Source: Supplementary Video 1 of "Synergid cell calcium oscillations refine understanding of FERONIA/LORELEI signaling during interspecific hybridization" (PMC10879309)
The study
The authors film synergid cells, the two cells flanking the egg in the ovule, as pollen tubes reach them in dissected, living Arabidopsis thaliana pistils. They compare pollen from the same species, other species and a mutant, on wild-type and signalling-mutant females.

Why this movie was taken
It is the same-species reference cross, wild-type A. thaliana female x wild-type A. thaliana pollen (female first in the printed label). Synergids express the FRET calcium sensor Yellow Cameleon 3.6 (MYB98:YC3.60; a higher YFP/CFP ratio means more calcium). The pollen tube expresses LAT52:dsRED (red). Single-panel confocal time lapse; the analysis calculated the ratio only inside hand-drawn synergid regions, so the speckled patch is probably that region, but the paper gives no colour key for the composite. Frames were taken every 10 s, starting before contact; no clock or scale bar is printed, and the frame of contact is not marked.

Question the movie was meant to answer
What happens to synergid calcium, to the synergid cells and to the pollen tube when a same-species pollen tube arrives?

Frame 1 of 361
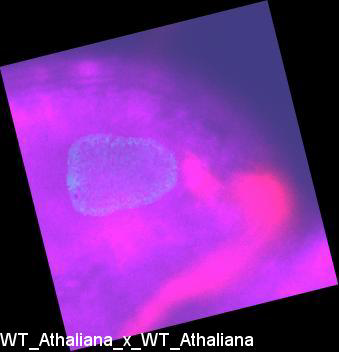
Two synergids sit beside the egg at the micropylar end of the embryo sac, where they normally both call in the pollen tube and receive it. Under the control of MYB98 they secrete attractant peptides such as the LUREs. Work in Arabidopsis shows that their filiform apparatus, a folded wall and membrane facing the micropyle, then senses the tube through FERONIA and its partner LORELEI. Synergid calcium begins to oscillate, the tube slows and bursts to release two sperm cells, and the receptive synergid degenerates. This wild-type cross tests how those steps line up in time, with YC3.60 reporting synergid calcium and dsRED filling the tube's cytoplasm.

At this moment the tube has been guided almost to its target but has not visibly discharged. Its dsRED-filled shank turns sharply at the ovule's edge, probably at the micropyle, and a second dsRED segment, probably the tip with its link to the shank out of focus, lies just short of the tapered end of the speckled region. That region is probably the synergid pair, its tapered end the filiform apparatus. It is intact and no dsRED has spread into it. Its calcium level cannot be judged from one frame, so this is the baseline.

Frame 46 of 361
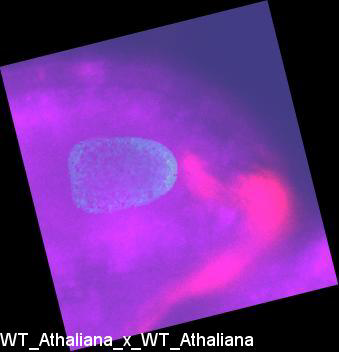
The synergids have begun a series of brief calcium pulses in response to the pollen tube. The YC3.60 ratio stays at baseline until 1.7 min, then peaks at 2.0, 3.5 and 6.0 min and is climbing into a fourth pulse at 7.5 min. Each large pulse rises and falls within about 20-50 s, which fits channel opening followed by pumping and buffering. The peaks are strongest, and locally saturate, along the micropylar border next to the tube tip, near the filiform apparatus where FERONIA and LORELEI act. The two flanks of that end do not always fire together: the first pulse starts on the flank nearer the ovule's outer edge, the second is strongest on the flank facing the tube's shank, and small rises at about 4 and 6.8 min are mainly on the outer flank. These flanks may belong to different synergids.

In earlier work, synergid oscillations begin once the tube apex touches the cells and require FERONIA and LORELEI (PMC8976062), so the visible gap to the synergids is probably already bridged out of focus. The visible tip segment barely advances, as if the tube has slowed or paused. It has not burst, since dsRED remains confined to it, and the synergids look intact. The dimmer distant shank could reflect cytoplasm moving forward or focus drift.

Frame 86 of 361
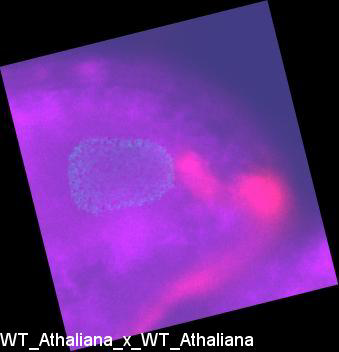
The synergids pulse calcium repeatedly rather than holding it high. The YC3.60 ratio peaks at 7.7, 9.2, 10.5, 12.8 and 14.0 min, with a weaker rise near 12 min, and returns close to baseline in between. That makes a pulse about every 1.5 min, each lasting a few tens of seconds. The 10.5-min pulse is the largest yet and lights the whole micropylar border at once. Others favour one flank: near 9 min the outer flank rises about 20 s before the shank-facing one, and at 14.0 min only the outer flank fires. The two synergids may therefore each have their own trigger, with loose coupling. Release from stores or influx, followed by pumping out, would produce such pulses.

The tube tip creeps forward and broadens until it nearly abuts the synergids, whose facing end looks blunter, so the tube may be pressing against the filiform apparatus. Such slow progress fits synergid signalling restraining growth before rupture. The dsRED shank dims behind the bend from about 9 min, probably as cytoplasm moves tipward or drifts out of focus. No dsRED has entered the synergids, so there is no sign of discharge or synergid collapse yet.

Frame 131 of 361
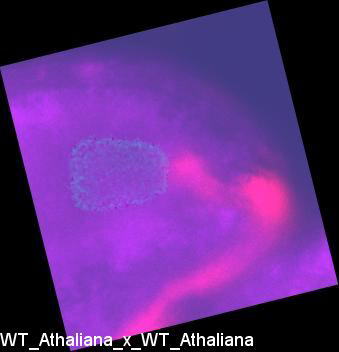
The synergids keep firing, now slightly faster, so they remain in the signalling phase of reception. The YC3.60 ratio peaks at 14.5, 15.5, 16.3, 17.5, 19.0, 20.2 and 21.2 min, about one pulse a minute, and is low again at 21.7 min. Most peaks are strongest at the micropylar end, which fits repeated activation near the filiform apparatus. The flanks sometimes take turns: the 14.5-min pulse is on the shank-facing flank, half a minute after the outer flank fired alone. The pulses are smaller than the largest earlier ones and the resting ratio drifts down, which could be bleaching of the sensor rather than falling calcium. Full recovery each time suggests the synergids can still clear calcium, as living cells with working pumps would.

The tube tip edges a little farther inward and looks broader and more diffuse, while the facing synergid border retreats slightly. The tube may be pressing into that end. The dsRED bend dims at 14.5 min and recovers, so that change was probably reversible streaming or focus drift. From about 19.5 min dsRED also strengthens far back at the edge of the field, either more cytoplasm arriving or another tube following. With dsRED still in the tube and none spreading through the synergids, neither discharge nor synergid collapse is evident.

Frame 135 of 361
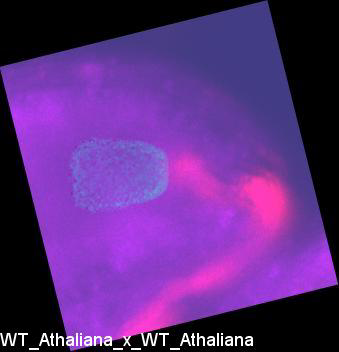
The synergids fire another pulse in the minute-scale series. The YC3.60 signal stays low until 22.0 min, jumps within one 10 s step at 22.2 min, and has partly fallen by 22.3 min. The peak hugs the micropylar end facing the tube, strongest at the shank-facing corner, with a weaker rise deeper in the pair. This fits a rapid opening of calcium channels near the filiform apparatus, with calcium then spreading, being buffered and pumped out. One corner leading could mean that one synergid, or one patch of its membrane, responds more strongly.

The pulse comes one minute after the last and is no larger than its neighbours, so nothing suggests that reception has entered a new stage.

The tube tip dims slightly, but so does the surrounding tissue, so this is a focus change rather than loss of cytoplasm. The shank keeps its dsRED and none enters the synergids, so discharge is not evident.

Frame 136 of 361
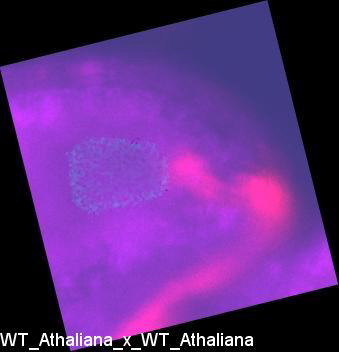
The synergids have returned to low calcium within about 20 s of the peak. At 22.5 min the YC3.60 signal is weak throughout the pair, with the strong micropylar edge and corner gone and only a faint rim left. Pumps and buffers cleared the calcium quickly, as only living synergids could, and the time course matches the other pulses in the series.

The tube tip regains dsRED in the same step and the bend becomes rounder, but the surrounding ovule tissue brightens too, so the sample was probably refocused. The rise at 22.2 min came before this step, so refocusing does not explain the pulse, although it could exaggerate the last part of the fall.

The brighter tip therefore need not mean cytoplasm surging forward. The tube keeps its dsRED, none enters the synergids, and they remain intact, so reception has not visibly reached discharge.

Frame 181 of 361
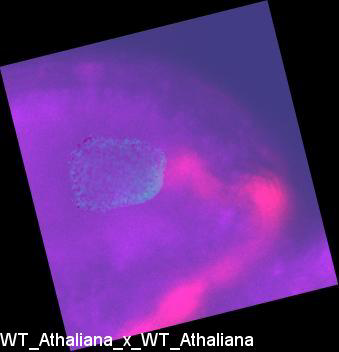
The synergids keep cycling calcium at about one pulse a minute, and the response is still strongest at the tube-facing end. The YC3.60 ratio peaks at 23.2, 24.2, 25.3, 26.3, 27.3, 28.2, 29.3 and about 30 min. Between peaks it usually falls back to baseline, though it stays partly raised between the 25.3- and 26.3-min rises. The shank-facing flank fires at nearly every peak. The outer flank often joins within 10 s but is weak or silent at others, such as 28.2 min. Calcium probably enters or is released near the filiform apparatus, spreads inward and is then cleared.

The tube tip dims but creeps on against the synergids, spreading toward their shank-facing corner as that border retreats. Far back along the shank, a wide, dsRED-rich front becomes clear by 27.5 min and moves toward the ovule. It could be dense cytoplasm travelling forward, or a second tube following the first. No dsRED enters the synergids, so the dimming tip is not evidence of discharge.

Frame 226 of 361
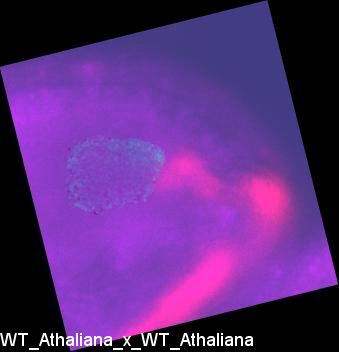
The synergids continue their minute-scale pulses, at 31.2, 32.2, 33.7, 35.0, 36.3 and 37.2 min, with a smaller extra rise at 32.7 min. The 33.7-min pulse is the largest for nearly 20 min, though weaker than the biggest early ones. It runs along the tube-facing border, with a smaller patch at the opposite end, and is cleared within about 20 s. Recovery after every pulse argues against the lasting overload expected of a dying synergid.

At the end of this interval the flanks fire in turn: the shank-facing flank peaks at 37.2 min and the outer micropylar corner at 37.5 min. The two synergids may be slightly out of step. Meanwhile the shank-facing corner recedes and the tube's dsRED widens along it. The tube is therefore probably growing past the filiform apparatus along the synergid surface. In earlier work tubes pass the filiform apparatus this way and burst beyond it (PMC4160995).

Farther back, the rounded, dsRED-rich front advances steadily toward the bend while the shank ahead stays dim. That shape and slow pace now favour a second tube over streaming cytoplasm, suggesting that attraction is still active. No dsRED floods the synergids, so discharge is still not evident.

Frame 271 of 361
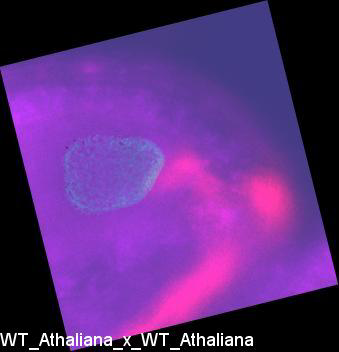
The synergids keep pulsing calcium, and their two micropylar flanks increasingly take turns. The shank-facing flank peaks at 38.0, 38.8, 40.0 and 42.3 min, and the outer flank at 38.5, 40.8, 41.7, 42.5, 43.7 and 44.8 min. The two synergids are probably firing partly out of step, though their shared boundary is not resolved. After 42.3 min the pulses stand out best on the outer flank, while the shank-facing corner, where the tube lies, shows only low, blurred rises.

The first tube keeps creeping along that shank-facing side. Its dsRED forms a wedge there, and the synergid border beside it has now retreated by roughly a quarter of the pair's length since the start. No dsRED enters the synergids: still no visible discharge or collapse.

The presumed second tube slows but does not stop. Its front leaves the first tube's wide bend and takes a tighter path, and by 43-45 min faint dsRED reaches the region beside the micropyle. Its arrival while the first tube is still filled supports two separate tubes and continuing attraction. The first tube's bend dims near 41.5 min and recovers, probably through focus or streaming.

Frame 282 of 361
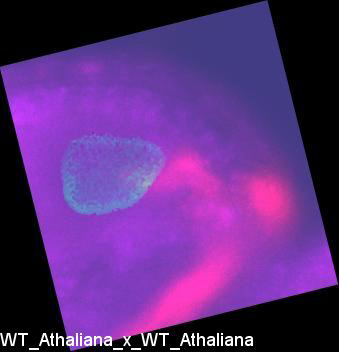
The synergids no longer clear their calcium fully. After a rise at about 45 min, a small YC3.60 patch remains on the tube-facing flank at 45.7 min. It spreads around the whole border at 46.0 min and then retreats mostly to that flank, but the ratio stays well above its earlier resting level and climbs again at 46.8 min. On the outer flank this is a distinct peak at 46.0 min followed by partial recovery. The shank-facing half, beside the tube, instead rises in small steps and stays raised for nearly a minute, longer than any previous pulse there. Pulse spacing itself is not new, since pulses about a minute apart have been usual for half an hour. The change is the failure to return to baseline, which could mean stronger stimulation by the tube or clearance falling behind.

A faint warmer tint lies just inside the synergids beside this patch. It could be the tube overlapping or beginning to enter, or simply a high ratio. The first tube keeps its dsRED, so no burst is evident. The presumed second tube's faint leading part holds beside the micropyle, with little further change.

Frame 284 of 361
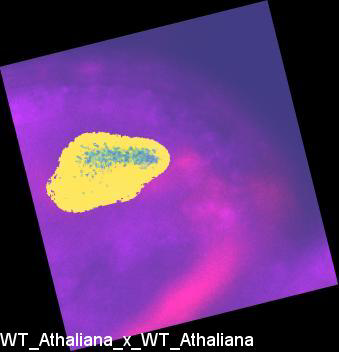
The first pollen tube has very probably burst and discharged, and the receptive synergid is probably collapsing with it. By 47.0 min dsRED drops abruptly at both its bend and the segment beside the synergids, as a pressurised tube would when it ruptures. The presumed second tube stays filled, which argues against focus loss and supports it being a separate tube.

In that same 10 s, YC3.60 signal saturates at the synergids' far end. By 47.2 min it fills nearly the whole region, which bulges that way, sparing a band along one flank that may be the surviving synergid. Unlike earlier pulses, this one starts away from the filiform apparatus, so the segment I called the tip was perhaps shank, with the true apex already deeper and out of focus. Massive calcium entry through a ruptured membrane would fit, but dsRED bleeding into the YFP channel or loss of CFP could also saturate the ratio. Released dsRED itself is not clearly visible beneath this signal.

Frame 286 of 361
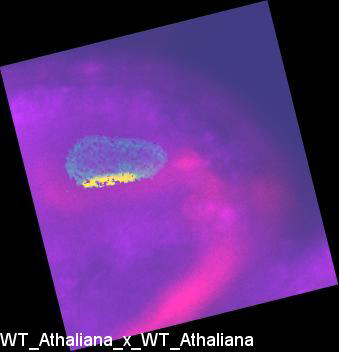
The receptive synergid has probably ruptured and lost its contents, while its neighbour survives and begins to recover. The saturated YC3.60 area on the shank-facing flank thins at 47.3 min, leaving a tail at the far end. By 47.5 min that side is gone except for a strip, and diffuse dsRED glows beyond it around the far end. A broken synergid would lose its sensor as it mixes with pollen tube cytoplasm, so this missing signal means cell loss, not low calcium. The glow is the first clear sign of the discharged contents, though the sperm cells cannot be seen.

The remaining smooth, elongated cell is the outer of the two. I probably took too little of it as the survivor, because its rim was saturated too. It has dropped out of saturation within 10 s, but at 47.5 min its ratio is still about as high as at the peak of a strong earlier pulse. It therefore probably shared the calcium surge and has not yet cleared it, although spilled sensor and dsRED could overlap its edge.

The segment at the micropyle regains some dsRED, possibly residual cytoplasm from the burst tube. The presumed second tube stays filled, without clear advance.

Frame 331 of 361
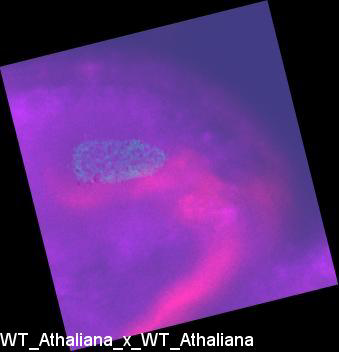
The surviving synergid clears its calcium load and falls quiet, while pollen tube contents occupy the space its lost partner probably held. The last saturated YC3.60 patch is gone by 47.8 min, and the survivor's ratio then decays smoothly to its earlier resting level by about 49 min. That is much slower than the 20 s of an ordinary pulse, as expected after a larger load. A dsRED band now runs from the micropyle along the lost cell's flank and pools at the far end, persisting to 55.0 min. This strengthens the case for discharge into the receptive synergid, whose remains seem to confine the cytoplasm. Sperm release and fertilisation are not visible.

The survivor keeps its elongated outline and sensor, so it is probably intact. From about 50 to 54.7 min it shows no clear pulse, where four or five would have been expected before, as if tube-driven stimulation had ended. At 55.0 min it then fires one brief pulse through the whole cell, so it can still generate and probably clear calcium signals.

The presumed second tube has its rounded, dsRED-filled end just outside the micropyle. That end keeps brightening but hardly advances, and no second burst is evident.

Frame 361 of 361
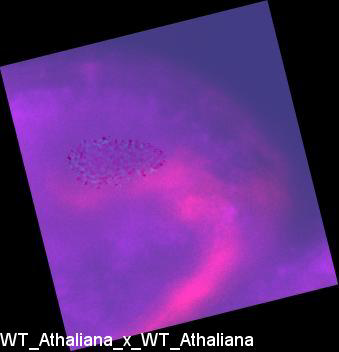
The surviving synergid is mostly quiet but still fires occasional calcium pulses, and its partner does not recover. The 55.0-min pulse is gone 10 s later. Two more follow: a weak one at 57.5-57.7 min that begins beside the discharged contents, and a stronger one at 58.7 min, clearest at the micropylar end. Each is brief, as before, but three in the last five minutes compare with about one a minute before discharge. The grainier signal suggests less usable sensor, perhaps from bleaching, yet these rises are coordinated across much of the cell, so ratio noise alone is unlikely. The cell keeps its outline and responds, so it is probably alive.

dsRED still lies along the flank of the lost synergid, slightly more diffuse, as expected if released cytoplasm spreads within the remains. The presumed second tube stays filled beside the micropyle and shows no burst or clear entry. In other work the persistent synergid stays intact at this step and can still attract tubes if fertilisation fails. After fertilisation it is removed only with some delay (PMC11953305), so this cell cannot be called inactivated.

Overall, some 40 calcium pulses preceded abrupt tube discharge and probable loss of one synergid, after which pulsing in the survivor stopped and then returned only sparsely.

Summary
Synergids guide the pollen tube in and then, in earlier work, use FERONIA and LORELEI at the filiform apparatus to prepare its reception. Here the first tube was already near the synergids at 0 min. From 2.0 min the synergids' YC3.60 ratio rose and fell in about 40 brief pulses, each about 20 s wide. They came roughly every 1.5 min at first and about every minute from 14 min on, usually strongest at the tube-facing end. The two flanks often fired together but sometimes took turns. This fits local calcium entry or release followed by clearance. Meanwhile the tube crept slowly over the micropylar end and along one flank, as tubes do in earlier work when they pass the filiform apparatus (PMC4160995). In the last minute before discharge the ratio beside the tube stayed raised instead of recovering.

By 47.0 min the first tube abruptly lost dsRED, and by 47.2 min the ratio saturated across most of the synergid region. By 47.5 min the flank beside the tube had lost its sensor signal, and dsRED then occupied that space, so the tube very probably burst into the receptive synergid and that cell collapsed. The other synergid kept its outline, took about 1.5 min more to clear its raised ratio, stayed quiet for some 5 min, and then fired three isolated pulses. Sperm release and fertilisation were not visible.

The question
The movie answers much of the question. In this same-species cross, synergid calcium pulses about once a minute before discharge, surges with it, and pulses only rarely in the survivor afterwards (for example frames 13, 64, 134, 203, 284, 331, 353). Individual pulses rise and fall without refocusing, so they are not a focus effect. In the paper's lorelei movie with the same pollen the ratio drifts down without comparable pulses, which fits a need for LORELEI, though that is one ovule each. The tube's abrupt dsRED loss at frame 283, sensor loss from one flank by frame 286, and dsRED in that space from then on strongly support tube rupture and loss of one synergid. Contact cannot be timed exactly. Oscillations follow contact in earlier work (PMC8976062), so it was probably made by 2 min. Pulse amplitudes are uncertain because there is no colour key, the early peaks saturate and the baseline drifts down, probably in part through bleaching. The saturated ratio at discharge could include dsRED bleed-through or lost CFP, and one ovule cannot show how typical this is.

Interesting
1. A probable second tube enters the field from about 20 min, is clear by 27.5 min, and reaches the micropyle by about 43-45 min, before the first tube bursts. It then stays there, filled, to the end. I am confident that it is a separate tube, because it keeps its dsRED when the first empties. In other work wild-type ovules that drew two tubes did so within 45 min, before the block was strict (PMC11169409). Pollen from two differently labelled lines, imaged in depth for hours, would show whether it enters.

2. The final surge first saturates at the end away from the micropyle, unlike earlier pulses. The first tube had been growing along that cell's flank, so its true apex may have been deep beside or inside the synergid when it burst. Confidence is moderate, since bleed-through is possible. Fast volumetric imaging with a membrane marker and a red-free pollen tube would test it.

3. The two micropylar flanks, which probably belong to different synergids, pulse partly out of step, and the ratio beside the tube stays raised just before discharge. That failure to recover may mark the switch from signalling to collapse. Confidence is low to moderate, because the cell boundary is unresolved and the tube overlaps that corner. Separate CFP and YFP traces for each synergid, across many ovules, would test it.

